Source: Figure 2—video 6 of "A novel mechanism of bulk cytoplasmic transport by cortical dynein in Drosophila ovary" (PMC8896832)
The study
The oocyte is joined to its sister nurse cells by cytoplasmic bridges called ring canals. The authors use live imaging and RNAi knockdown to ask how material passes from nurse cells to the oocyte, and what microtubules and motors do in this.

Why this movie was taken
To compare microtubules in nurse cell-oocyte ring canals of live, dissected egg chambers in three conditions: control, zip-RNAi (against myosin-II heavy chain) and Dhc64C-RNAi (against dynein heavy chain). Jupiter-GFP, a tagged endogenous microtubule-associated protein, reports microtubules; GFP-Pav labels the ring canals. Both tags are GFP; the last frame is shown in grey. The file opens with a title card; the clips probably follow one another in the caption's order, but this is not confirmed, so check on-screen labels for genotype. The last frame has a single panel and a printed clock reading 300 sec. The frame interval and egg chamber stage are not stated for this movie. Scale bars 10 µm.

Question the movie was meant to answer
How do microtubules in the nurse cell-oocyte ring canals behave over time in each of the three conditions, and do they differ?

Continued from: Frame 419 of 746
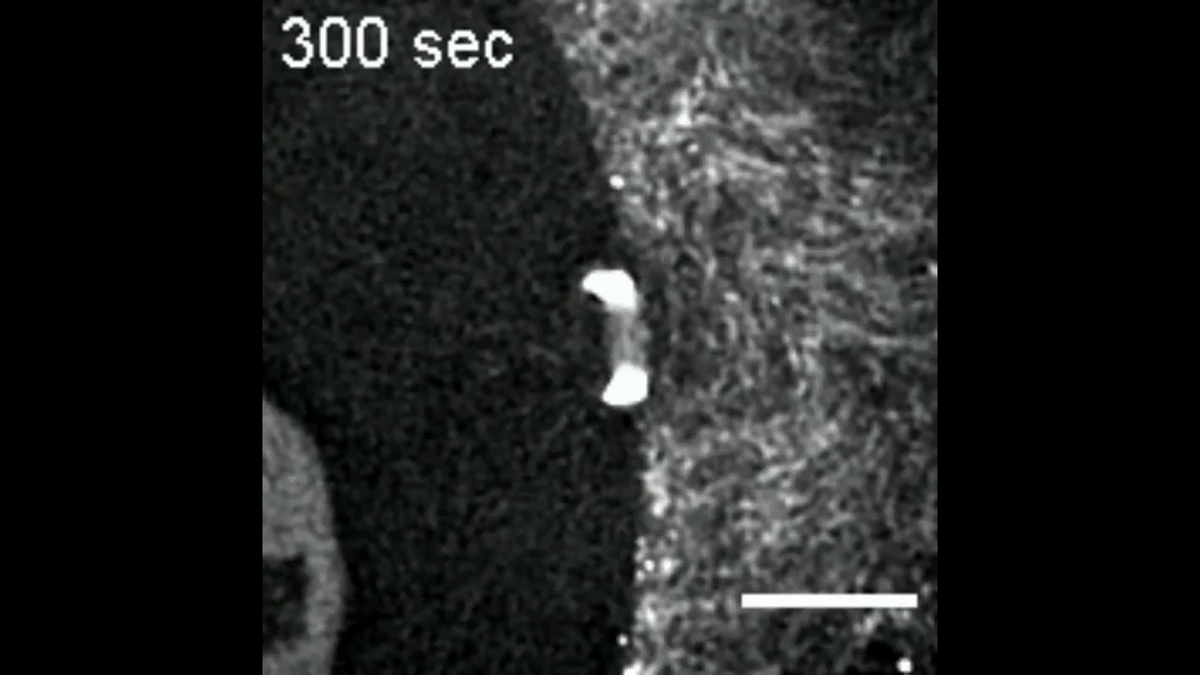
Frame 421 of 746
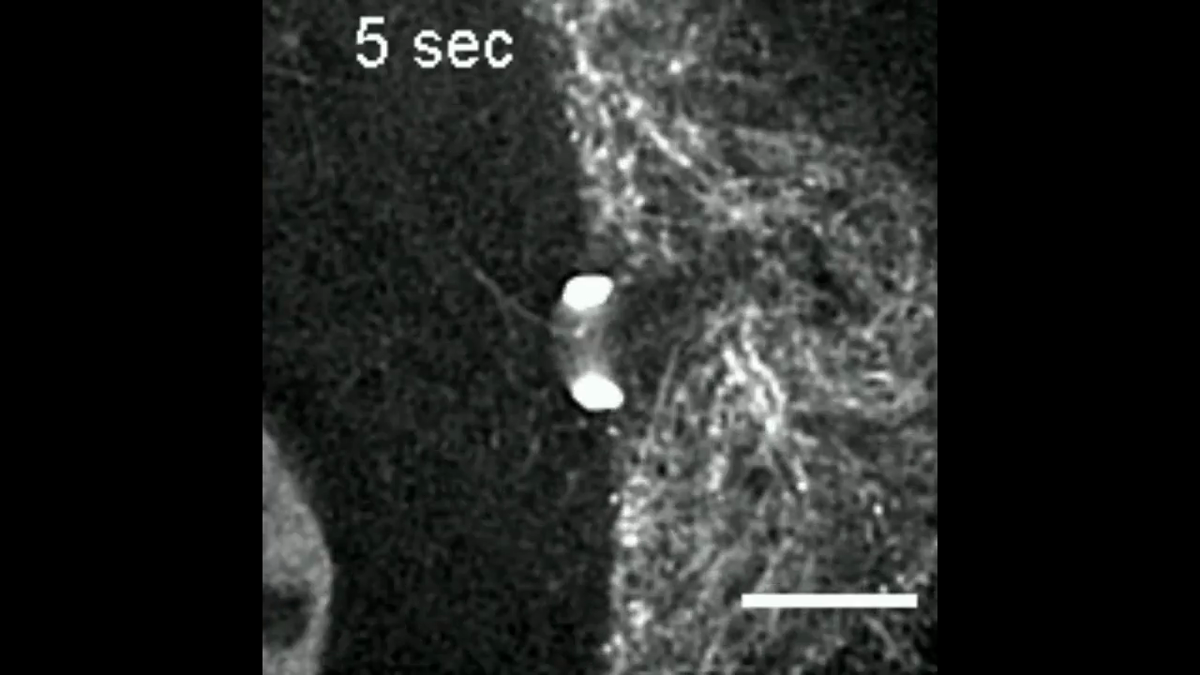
The zip-RNAi egg chamber has not reorganised suddenly: the clock has gone from 300 back to 5 sec, so this is a replay of the same cell near its start. The reappearing peaked bundle beyond the signal-poor pocket and the ring's return toward the nurse cell are therefore not new events.

The replay does show the filament before it is drawn in. With myosin-II reduced, a nurse cell microtubule about 6 µm long, slightly curved, runs into the canal opening just inside one GFP-Pav rim and ends at a small Jupiter-GFP-like spot within the passage. No fibre yet crosses the pocket to the oocyte mesh at 5 sec, although one does at 15-20 sec, so the spot may mark the leading part of the filament in the passage. It could be pulled by motors or carried by flow. The spot could also belong to the ring, and a single time point cannot tell these apart.

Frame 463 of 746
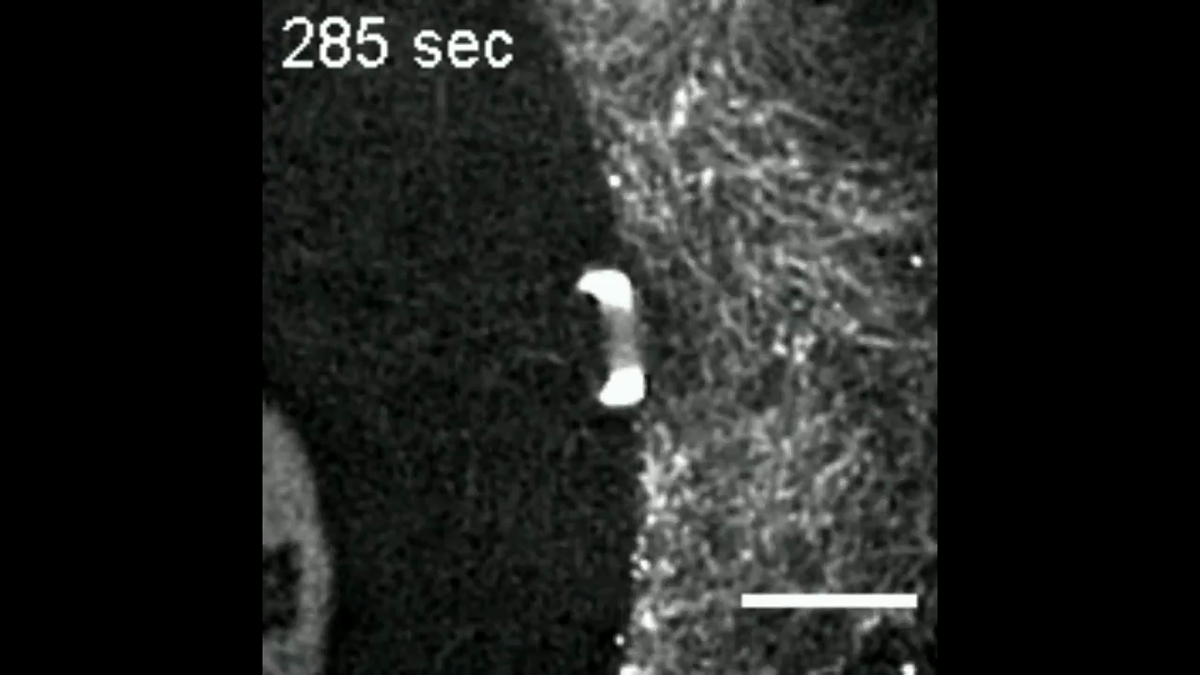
In the zip-RNAi egg chamber, nurse cell microtubules repeatedly come up to the canal while the oocyte network beyond it is rebuilt in place, so both behaviours continue with reduced myosin-II. This is still the replay, now sampled at other times. The filament in the opening lies 6 µm outside it at 5 sec but only about 3 µm at 45 sec, when a fibre arcs from the opening across the signal-poor pocket into the oocyte bundle. This strengthens the case for entry. Several faint filaments fan toward the canal at 100 sec, one points into the opening at 140 sec, and only a short trace is left by 285 sec.

In the oocyte, the bright Jupiter-GFP bundle beyond the pocket stays about 8-9 µm from the ring until roughly 245 sec, and its inner face shifts by only about 1 µm, so the network is not being pushed steadily deeper. The bundle then disperses, while the zone next to the canal stays dim. The upper GFP-Pav rim becomes hooked from about 205-220 sec, probably through ring tilt or deformation.

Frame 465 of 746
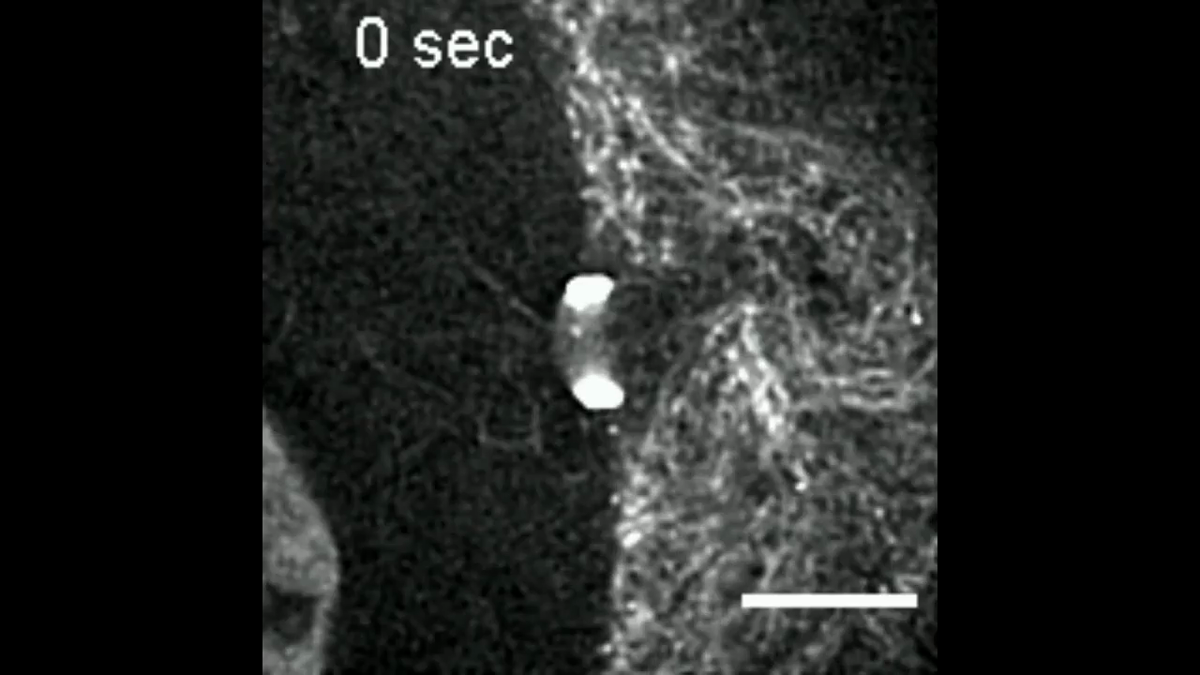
The zip-RNAi egg chamber has not snapped back to an earlier state: the clock has jumped from 285 to 0 sec, so the same recording is looping again. With its late and starting states now adjacent, the net change over about five minutes is clear in forward time. The oocyte loses its peaked microtubule bundle and a finer mesh spreads into the outer part of the pocket, leaving a dim zone about 4 µm deep in front of the canal. The nurse cell goes from several thin or bent filaments to one short trace.

The ring keeps its 5-6 µm opening but ends a little over 1 µm nearer the oocyte. The Jupiter-GFP-marked boundary beside it shifts by a similar amount, while the visible nuclear edge does not follow. Movement of the whole cell interface therefore fits better than tilt of the ring alone, although focus may contribute. With myosin-II reduced, this remodelling persists, and the early filament remains the best case for entry, though no filament is visible end to end through the canal.

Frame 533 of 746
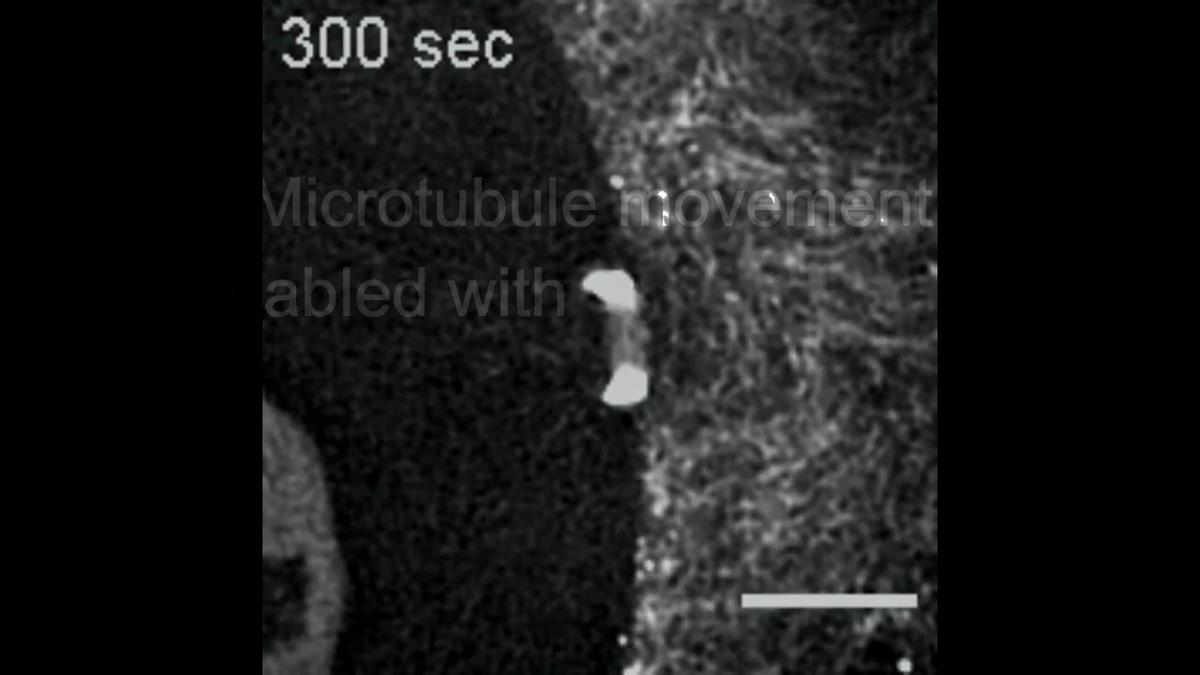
The zip-RNAi oocyte reorganises its microtubules in steps, and this replay of the same 300 seconds gives their order. The peaked bundle beyond the pocket becomes an upright wall facing the canal by 80-160 sec, bends outward into a looser fan by 220 sec, and is dispersed by 285 sec. Throughout, the brightest fibres stay about 8-9 µm from the ring until they disperse, as if they bend and slide past a clearance that is itself maintained. In the nurse cell, faint Jupiter-GFP filaments converge on the opening at 80 sec, but none of these can be traced through.

The visible edge of the nurse cell nucleus retreats by roughly 2 µm by 220 sec, then largely returns by 285 sec. That return coincides with the bundle's dispersal and most of the upper rim's displacement. A shared shift of the egg chamber or focal plane may therefore explain part of the late change, alongside real remodelling.

The final dimming is fade-out. The next caption does not yet show its genotype, so the dynein test remains pending.

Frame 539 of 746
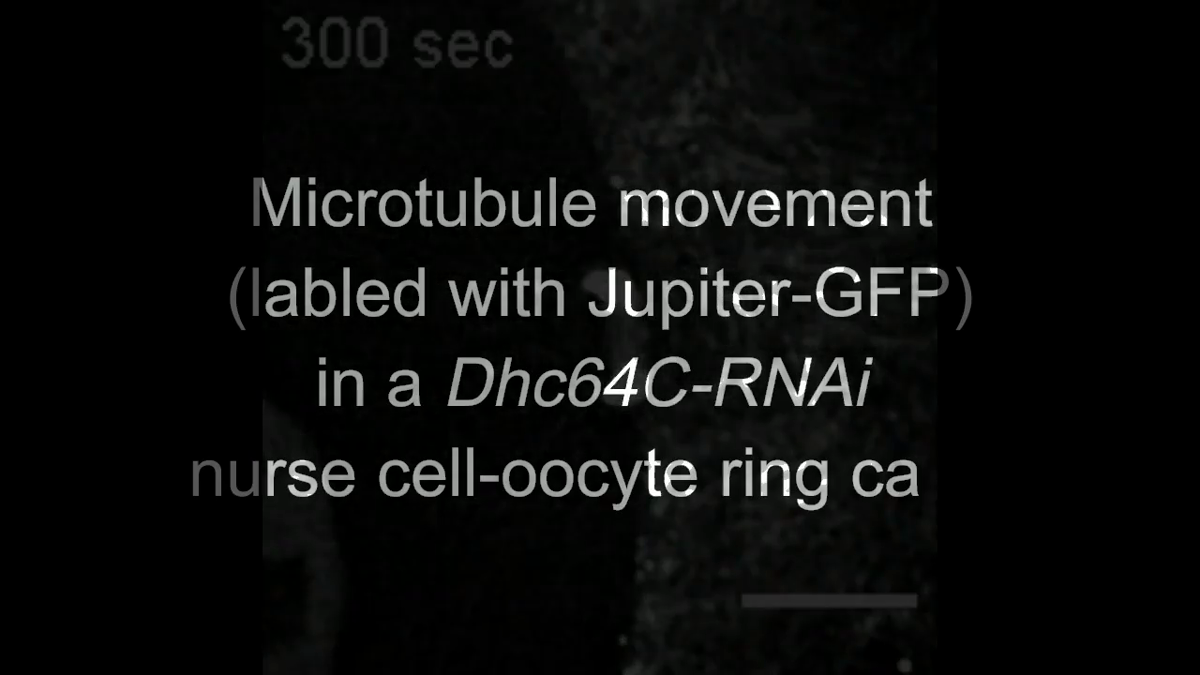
The next egg chamber is now confirmed as Dhc64C-RNAi, so its germline, the probable knockdown target, should have less dynein heavy chain while keeping myosin-II. The zip-RNAi cell did nothing new: its clock stays at 300 sec and its oocyte mesh keeps the same pattern as the clip fades, so the loss of Jupiter-GFP signal is not disassembly.

If dynein anchored at the cortex or on organelles pushes microtubules, or drives the flow that carries them, filaments at this canal should hold their positions and shapes. If they still shift, kinesin-1, which slides microtubules in these cells in other work, actomyosin, end dynamics or residual dynein could be responsible. Stillness would implicate dynein but not separate direct pushing from flow. Since dynein also helps organise the oocyte's microtubules, fewer filaments at the mouth would be a different defect from immobile ones. No Dhc64C-RNAi cell is visible yet.

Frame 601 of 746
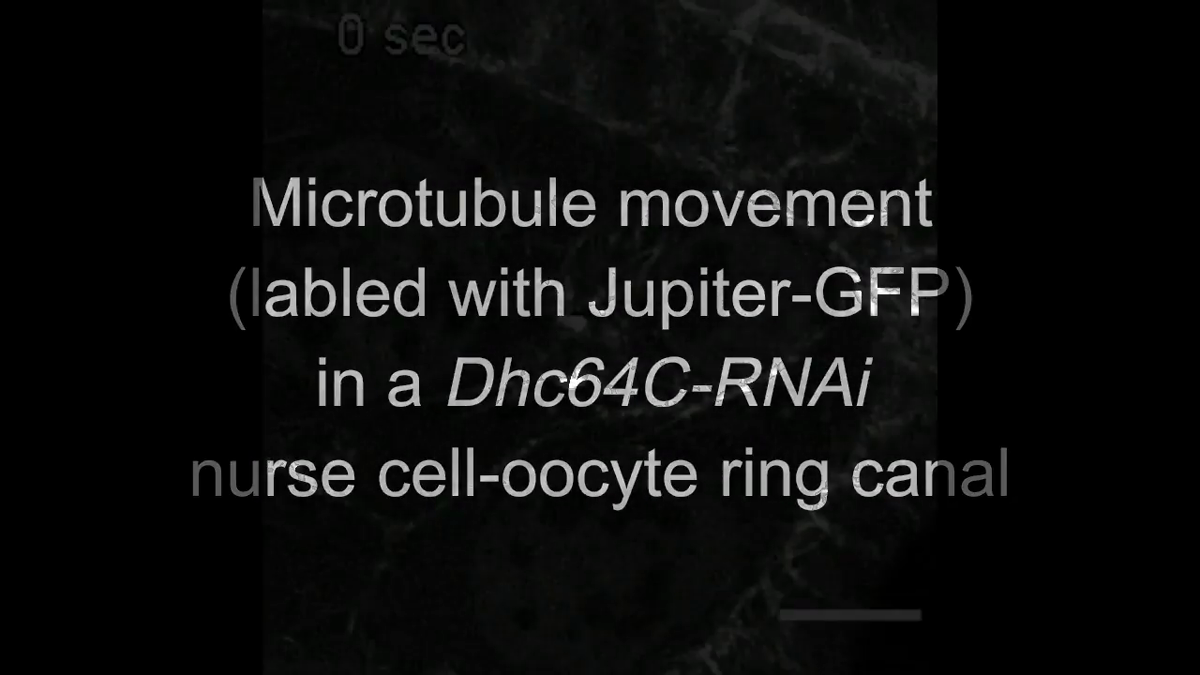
The Dhc64C-RNAi germline still contains abundant microtubules at 0 sec, so reduced dynein has not removed the polymer itself. Jupiter-GFP strands run along what are probably cell borders, some branching, with further fibres between the cells' dim interiors. Some of the peripheral strands could belong to follicle cells, because the tagged protein is endogenous. The dense mesh on one side of a single boundary, seen in the control and zip-RNAi oocytes, is not evident so far. That could reflect lost dynein-dependent organisation or a small oocyte, since dynein supports oocyte growth in other work, but this field is also somewhat wider and may be cut differently.

A large rounded body with dark patches is probably a nurse cell nucleus. Two bright spots about 4 µm apart near the middle may be GFP-Pav rims, but the caption overlies them, so the canal and the oocyte remain unassigned. The brightening is fade-in, and whether filaments move without full dynein is still untested.

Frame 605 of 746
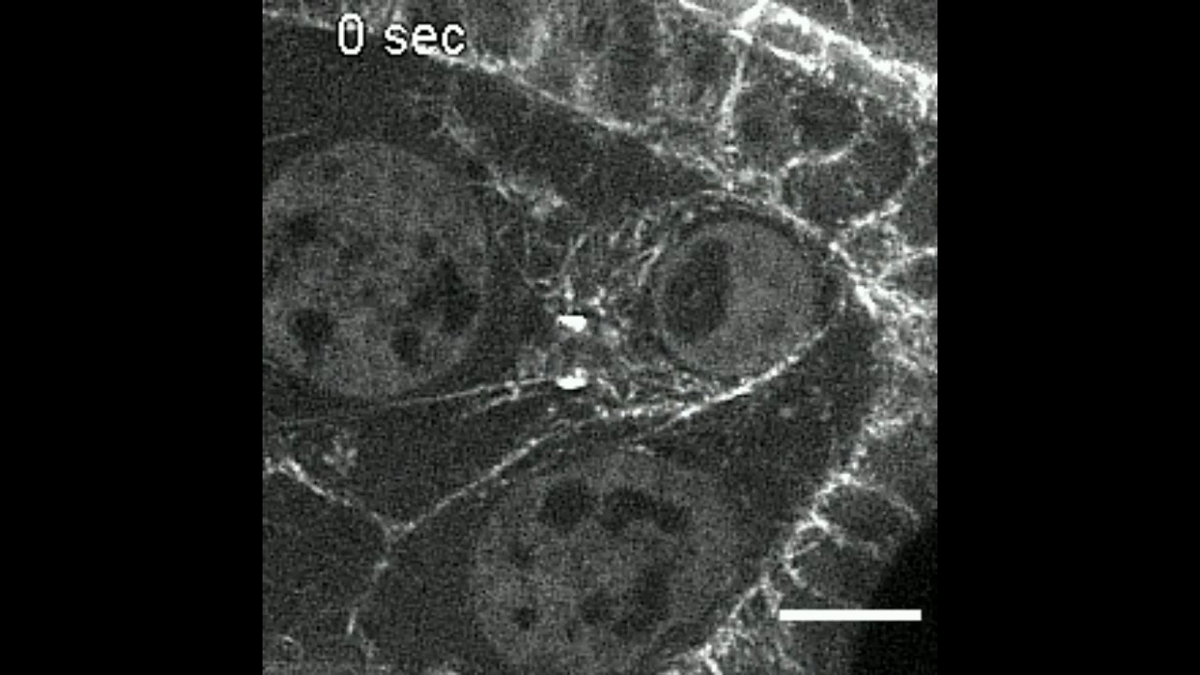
The Dhc64C-RNAi egg chamber has kept an open nurse cell-oocyte canal, but its probable oocyte is very small. Two GFP-Pav rims about 4 µm apart link a nurse cell to a cell roughly 20 µm long, lying against the follicle cells and largely filled by a single nucleus about 11 µm across. One large signal-poor body distinguishes that nucleus from the patchy nurse cell nuclei. Failed growth fits lost dynein-dependent delivery, as known from other work, although stage and section also matter.

The oocyte still has microtubules: curved Jupiter-GFP fibres crowd between the canal and nucleus and along the cell edge. This corrects my earlier impression that no oocyte-side mesh was evident; many of the outer strands I noted belong to follicle cells. Long, straight fibres also approach one rim from the nurse cell side, though part of that line could be a cell border.

Filaments are therefore available at the mouth, but at 0 sec their movement is untested.

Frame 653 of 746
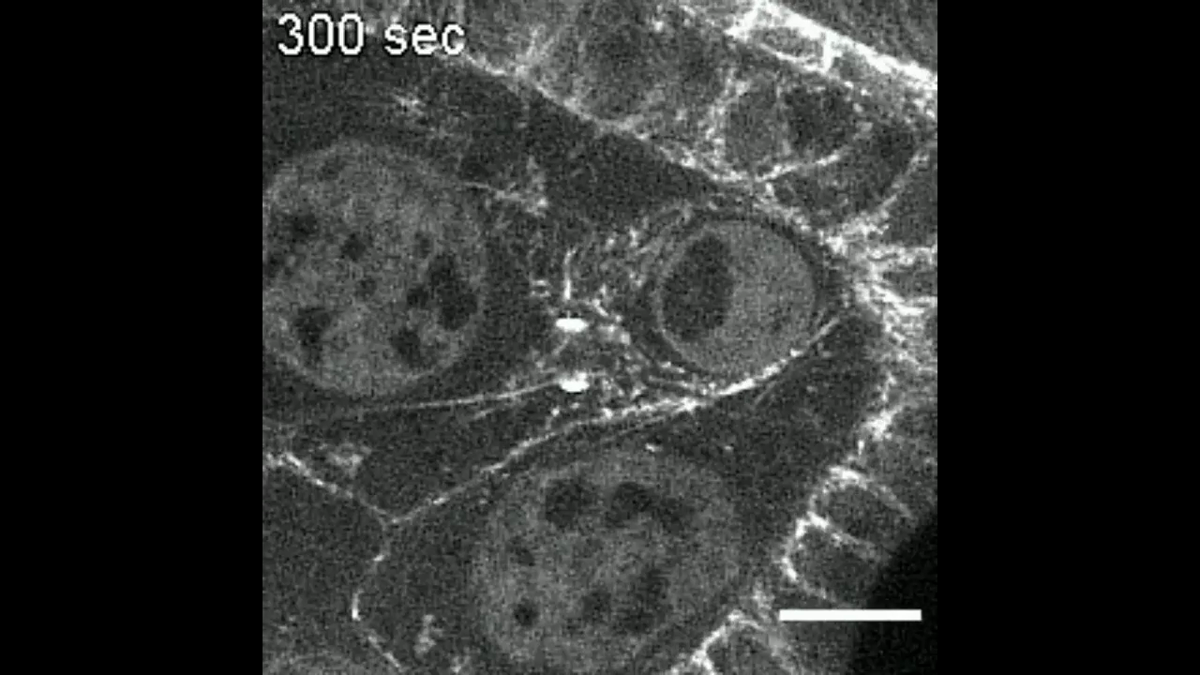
With dynein heavy chain reduced, the microtubules at the nurse cell-oocyte canal largely hold their positions for 300 sec, unlike the control and zip-RNAi cells. The long, nearly straight nurse cell line reaching one GFP-Pav rim, with a shorter branch beside it, remains recognisable throughout. Just inside the canal, the fine Jupiter-GFP pattern still correlates with itself at nearly 0.6 after 60 sec, against about 0.1 in the other two cells. That persistence supports dynein as a major driver of the movement, and suggests that the myosin-II presumably still present does not suffice. Loss of direct pushing and loss of flow would look alike, and part of the line may still be cell border or a bundle sliding along its own length.

The system is not frozen. In the small oocyte, arched fibres between canal and nucleus become fainter and more fragmented by 240-300 sec, while a short upright fibre near the other rim becomes clearer after the first minute. End dynamics, kinesin-1, residual dynein or slight focus change could explain this. The rims stay about 4 µm apart and the oocyte nucleus barely moves, so an open canal and available filaments do not by themselves produce visible transport.

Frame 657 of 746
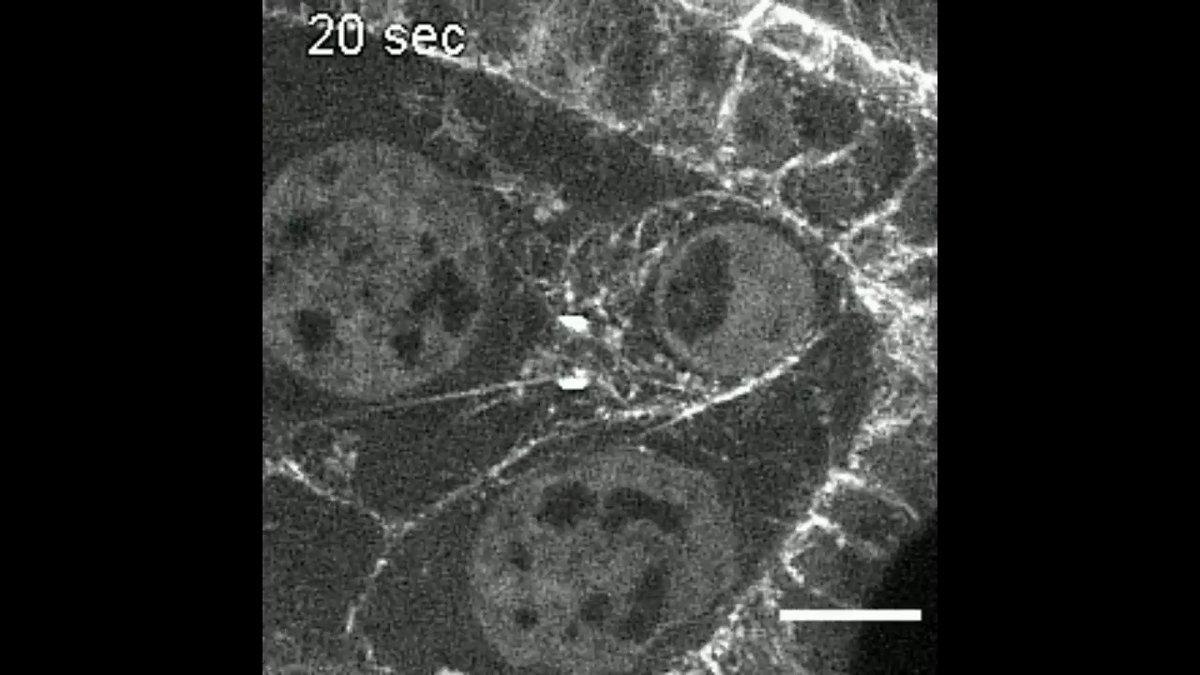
The Dhc64C-RNAi egg chamber has not suddenly regained microtubules: the clock has returned from 300 through 0 to 20 sec, so the recording is looping. In forward time, the nurse cell line reaching one GFP-Pav rim differs between its early and late states by only about half a micrometre of bowing, most of it in the last 20 sec or so. The rims, about 4 µm apart, and the oocyte nucleus also hold their places. This again fits weak transport when dynein is reduced.

The net change lies in the small oocyte, where curved Jupiter-GFP fibres, including a long arc around the nucleus on its follicle-facing side, are continuous at 0-20 sec but broken up by 300 sec. Neighbouring follicle cell borders and the dark patches in nurse cell nuclei also change, so a shift in focal plane probably explains part of this loss. The short upright fibre near the other rim goes the opposite way, fainter at 0-20 sec than at 300 sec, as expected if the section moves from one set of fibres to another.

